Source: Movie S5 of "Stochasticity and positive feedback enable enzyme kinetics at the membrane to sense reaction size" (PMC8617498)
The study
The authors reconstitute lipid kinases, phosphatases and Ras activators on artificial membranes, without cells, and follow how soluble enzymes act on substrates in membranes of different area.

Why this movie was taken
It follows 3 μM PTEN, a lipid phosphatase added from solution, converting PI(3,4)P2 to PI(4)P. PTEN has an N-terminal domain that binds PI(4,5)P2, a lipid that is neither the substrate nor the product here. The membrane is a flat supported lipid bilayer on glass. Chromium lines divide part of it into 5 × 5 μm corrals (grid, left); the area on the right is unrestricted free bilayer. Lipids diffuse within a corral but cannot cross the lines, and all regions share the same solution. The grey signal is 20 nM Cy3-DrrA, a fluorescent sensor that binds PI(4)P, so brighter means more product. The printed clock runs from 00:00 to 10:00 (read as min:s), 61 frames, so about 10 s apart. Scale bar 10 μm.

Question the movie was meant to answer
How does the sensor signal change over time in the corrals and in the free bilayer, and how do the two regions compare?

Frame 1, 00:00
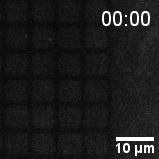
PTEN, a soluble phosphatase, has to land on the bilayer before it can work. There it removes the 3-phosphate from PI(3,4)P2, leaving PI(4)P, which recruits Cy3-DrrA from solution and so reports product. PTEN's N-terminal domain holds PI(4,5)P2, a lipid the reaction neither consumes nor makes, so this anchor should stay roughly constant as product builds up. That matters because an enzyme that binds its own product recruits more of itself as it works, and in such systems chance binding events and the exchange of lipids and bound enzyme across a membrane can make kinetics depend on membrane area. Here the chromium lines confine lipids, and any enzyme bound to them, to 25 μm² patches, while the neighbouring free bilayer lets them spread. Both draw on the same enzyme and sensor in solution, so the comparison mainly tests confinement.

At 00:00 the membrane holds little PI(4)P that the sensor can report: the corrals stand only faintly above the chromium, which blocks light and carries no fluid bilayer. The free bilayer is already about 30% brighter than the corrals, and brightest away from the grid. That starting signal could be unbound or weakly bound sensor, a trace of early product, or uneven illumination and shading by the chromium; one frame cannot separate these.

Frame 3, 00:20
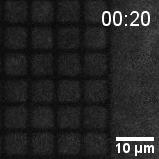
PTEN is probably already turning PI(3,4)P2 into PI(4)P across the whole membrane: in only 20 s, Cy3-DrrA signal above the level of the chromium nearly doubles, both in the corrals and in the free bilayer. The chromium itself brightens very little, so sensor is gathering on the fluid bilayer rather than the whole image simply brightening. The signal rises at once, without a visible lag, but some of this early rise could still be sensor equilibrating with PI(4)P already present.

No corral takes off ahead of its neighbours, and none stays behind. At 3 μM, PTEN probably lands many times in each 25 μm² patch; on other supported bilayers single PTEN molecules stay bound for only a fraction of a second (PMC7048775). Chance differences in enzyme arrival would then average out, and a constant PI(4,5)P2 anchor should give an early lead no way to amplify itself.

The free bilayer remains about 30% brighter than the corrals, especially away from the grid, but it was already so at the start, and uneven illumination or shading by chromium could contribute. That offset is therefore not evidence of faster catalysis there.

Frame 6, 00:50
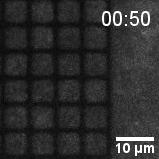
PTEN is probably still converting PI(3,4)P2 to PI(4)P quickly: over these 30 s Cy3-DrrA signal above the chromium climbs by a further half in the corrals and by about 40% in the free bilayer. The gain per second is already lower than in the first 20 s, the opposite of what self-recruitment would produce. The continued rise makes sensor settling onto pre-existing PI(4)P a less likely full explanation, although DrrA binds PI(4)P tightly in other work (PMC4467491), so slow sensor binding could make the signal lag behind the product.

The corrals still brighten together. They differ by several per cent, a little more than the flicker from frame to frame, but such offsets were already present in the first frames. No patch has a strong, lasting gradient inside it, as expected if lipids diffuse at about 5 μm²/s, as on other supported bilayers (PMC7048775), which would mix 25 μm² within seconds. That mixing cannot explain the agreement between corrals, since lipids do not cross the chromium; frequent PTEN landings from the shared solution probably do.

The free bilayer keeps its brightness offset and rises alongside the corrals, so confinement has no clear effect so far.

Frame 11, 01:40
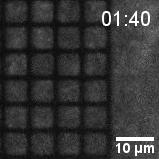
PTEN probably goes on converting PI(3,4)P2 to PI(4)P, but the net gain is slowing: Cy3-DrrA signal above the chromium rises by another third or so in the corrals and by about a quarter in the free bilayer over these 50 s, at roughly two thirds of the previous rate per second. If bound enzyme were recruiting more enzyme, the pace should quicken before it slows. It only slows, which fits an anchor lipid, PI(4,5)P2, whose amount the reaction leaves unchanged.

Some corrals now differ lastingly: a few sit 10 to 15% above the average from frame to frame and a few 10 to 15% below. Equal-sized parts of the free bilayer differ by as much, although lipids there can flow between them within seconds. Uneven illumination therefore probably causes much of the spread, and it need not mean that PTEN works faster in some corrals.

There is no plateau yet. The slowing could already reflect falling PI(3,4)P2, but the sensor also limits what can be inferred: at 20 nM it probably labels only a fraction of the PI(4)P, and slow delivery from solution could shape the curve and smooth differences between patches. The free bilayer keeps pace with the corrals, still without a clear effect of confinement.

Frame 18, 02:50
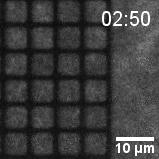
PTEN probably continues to turn PI(3,4)P2 into PI(4)P across the whole membrane. Over these 70 s, Cy3-DrrA signal above the chromium gains a further fifth to a quarter in both corrals and free bilayer, clearly more than the flicker but at a still lower rate than before. The steady loss of pace without any burst is what falling substrate would give, although sensor delivery could produce the same shape.

The corrals that were dim or bright keep their rank and brighten with the rest, at nearly the same proportion to the average. A proportional, lasting offset of this kind fits fixed differences in lipid content or illumination better than a chance enzyme landing that amplified itself, because amplification should widen the proportion.

The free bilayer also forms no PI(4)P-rich domain that grows or spreads. Its brighter zone far from the grid was there from the start and stands out less now, and the fine texture within it changes between frames, so it is not evidence of a reaction front. Confinement still has no clear effect.

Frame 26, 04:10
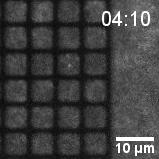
PTEN's net output is now small but still detectable: averaged over each region, Cy3-DrrA signal above the chromium rises by nearly a tenth over these 80 s in both corrals and free bilayer, a change too slight to see reliably between two single frames. The climb has therefore slowed in both regions together. Dwindling PI(3,4)P2 could explain this, but so could sensor binding nearing its limit or bleaching offsetting new binding, so the approach to a plateau does not prove that the substrate is used up.

No corral switches to a high-PI(4)P state, and none is left behind. Because substrate loss or sensor saturation could also let slow patches catch up, this late uniformity says less about feedback than the shared early rise did.

A small bright spot in one corral at 04:10 was absent 10 s earlier. It is probably a sensor aggregate or vesicle touching the membrane, since PI(4)P made at one point should spread across the patch within seconds, and the rest of that corral matches its neighbours.

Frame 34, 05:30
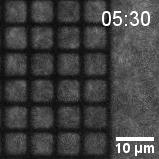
PTEN's net output is close to its end: averaged over the region, Cy3-DrrA on the corrals still gains about 5% over these 80 s, while the free bilayer gains about 1%, no longer clearly above the flicker. Only PTEN is described as acting here, with no kinase to rebuild PI(3,4)P2, so PI(4)P should accumulate or hold rather than cycle. The nearly steady signal probably reflects sensor exchanging between solution and a PI(4)P pool that is almost constant, or that already exceeds what 20 nM sensor can report.

The last trace of rise in the corrals hints that they approach the plateau marginally later than the free bilayer, but the difference is at the limit of what the movie resolves. No patch breaks away, so confinement still has no clear effect.

The bright spot seen at 04:10 was gone by 04:20, and its corral looked like its neighbours. Whatever touched down there did so only briefly, and it seeded no lasting PI(4)P-rich patch.

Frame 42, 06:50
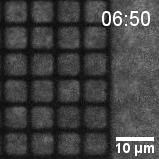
The membrane shows no net change over these 80 s: Cy3-DrrA holds its level on the corrals and free bilayer, within the flicker between frames. PTEN may have little PI(3,4)P2 left, or may still be making PI(4)P that the sensor cannot register.

The plateau adds one point about the corrals. Each is a sealed lipid pool that cannot borrow substrate from its neighbours, so a patch where PTEN had stalled should remain far below the rest. None does: the dimmest corrals lie within about 10% of the average, and two that trailed by nearly 15% around 02:30 have closed most of the gap. Slow patches catching up or drifting illumination could explain that closing. Brief brighter patches in single corrals or in the free bilayer fade by the next frames instead of growing. Every corral therefore probably got enough PTEN from solution to convert a similar share of its substrate, although a saturated sensor could hide modest differences. Signal also does not fall in either region, so there is no sign of net PI(4)P loss, and any bleaching is slight or offset by fresh sensor from solution.

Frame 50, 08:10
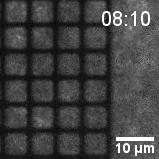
The system shows no net change over these 80 s: Cy3-DrrA keeps its level in the corrals and free bilayer, so any PTEN turnover still under way adds no detectable PI(4)P signal.

The long plateau makes the kind of sensor limit matter, which refines my earlier caution that saturation could hide differences between patches. If the shared 20 nM supply of sensor were the limit, PI(4)P-rich patches should still draw a larger share, provided DrrA can exchange through solution. Only crowding on the membrane or very slow unbinding would mask them. The continued match among corrals, most within about 10% of the average, therefore modestly favours similar PI(4)P densities.

Two corrals show brighter patches at 08:10. One of these corrals has been 10 to 15% above the average for some minutes; the other lies near the average apart from this frame. Such patches also come and go in other corrals during the plateau, so they are probably uneven illumination or sensor noise, with an occasional cluster or vesicle touching down. Product made locally should spread across a patch within seconds.

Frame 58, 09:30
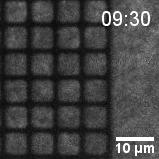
The membrane again shows no net change over these 80 s: Cy3-DrrA stays level on the corrals and free bilayer, so PTEN adds no PI(4)P that the sensor can resolve. The bright patch in one corral at 08:10 was gone 10 s later, and the other faded within about half a minute without brightening its neighbours or growing, so neither gives a sign of a locally amplified reaction.

Near the end of the recording, corrals and free bilayer have followed much the same course: a rise that is fastest at the very start, passes half of its total in a little over a minute, keeps slowing, and flattens at about five minutes with no patch left far behind. That is what an enzyme anchored by a lipid it does not make should do, with many independent landings averaging out in every patch. The movie alone cannot prove that the anchor is the reason. At 3 μM, even an enzyme with some feedback might arrive too often for chance to separate the corrals, and uneven illumination would hide modest differences in rate between single corrals.

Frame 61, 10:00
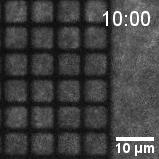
The membrane ends without net change: Cy3-DrrA holds the same level in the corrals and free bilayer over these last 30 s, within the flicker between frames, so PTEN adds no PI(4)P that the sensor can resolve. Most corrals end within about 10% of their average. The free bilayer is still 15 to 20% brighter than the corrals, an offset that was there at the start and proportionally larger then, so confinement has had no resolvable effect on timing or outcome.

The choice of substrate gives this result its meaning. PTEN's better-known substrate, PI(3,4,5)P3, yields PI(4,5)P2, the very lipid its N-terminal domain binds, so that reaction can recruit more enzyme as it proceeds; on other supported bilayers it starts with a lag and then accelerates (PMC5813967). With PI(3,4)P2 the product is PI(4)P, and that loop is probably open. The rise here had no lag and only slowed, which fits a reaction without strong feedback. A companion movie of this study, with 100 nM PTEN and a PI(4,5)P2 sensor, supports this: there the free bilayer reaches half its signal in about 95 s and the corrals in about 150 s. The two reactions differ in PTEN concentration and sensor as well as product, so a test at matched PTEN would be cleaner.

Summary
PTEN lands on the bilayer from solution, removes the 3-phosphate from PI(3,4)P2 and leaves PI(4)P, which recruits Cy3-DrrA. Its N-terminal domain binds PI(4,5)P2, which this reaction does not make, so product should not recruit more enzyme through that site. At 00:00 the membrane carried little sensor. Signal then rose at once in all corrals and the free bilayer, fastest in the first 20 s and slower in each interval after that. Half of the gain was present in a little over a minute, about two thirds by 01:40 and over 90% by 04:10; from about 05:30 the level held through 10:00. Above the chromium, the corral signal grew more than five-fold. No corral took off or stayed far behind, and no front crossed the free bilayer. Frequent PTEN landings probably averaged out chance within each 25 μm² patch. The plateau probably reflects dwindling PI(3,4)P2, although sensor limits could contribute.

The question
Sensor signal rises early, slows and then plateaus, with much the same course in the corrals and the free bilayer: scaled to their own start and end, they reach half of the rise after about 68 s and 67 s. Confinement therefore has no resolvable effect on timing. The free bilayer is 15 to 20% brighter at the end, but it was about 30% brighter at the start, so this offset is not evidence of faster catalysis. The half-times of single corrals spread by about 11 s (standard deviation), and equal-sized parts of the free bilayer spread by about 10 s, so the spread need not come from chance in the enzyme. Companion movies show what a difference looks like. With 100 nM PTEN and a PI(4,5)P2 sensor, the free bilayer reaches half its signal at about 95 s and the corrals at about 150 s. With a PTEN-DrrA fusion, which can bind the PI(4)P it makes, the rise starts with a lag, and the free bilayer is modestly ahead, at about 290 s against 320 s. Together these support missing feedback as the reason the regions agree here, though enzyme concentration also differs between the movies.

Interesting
First, the signal rises without a lag and slows from the start. This could be simple substrate depletion without strong feedback. I am confident of the shape but less so of the cause, because a companion movie of a different phosphatase (OCRL, same sensor and concentration) has a similar half-time of about 76 s, so sensor binding could help set the pace. Varying PTEN and DrrA concentrations separately would show which one changes the half-time.

Second, some corrals stay 10 to 15% brighter or dimmer than average for minutes, and the pattern drifts slowly; two that trailed around 02:30 had largely caught up by 06:50. The free bilayer shows offsets of the same size although its lipids can mix, so illumination is the likelier cause, with lipid content or a slower reaction as alternatives for the corrals. An inert fluorescent lipid, imaged in the same corrals, would separate these.

Third, a small bright spot appears in one corral at 04:10 and is gone 10 s later, and a speck in another corral stays near one place through much of the first two minutes. Neither seeds a spreading PI(4)P-rich patch. They are probably sensor clusters or vesicles touching or stuck to the membrane, but this is a guess. Faster imaging, with a membrane dye and a control lacking PTEN, would distinguish these from local product.

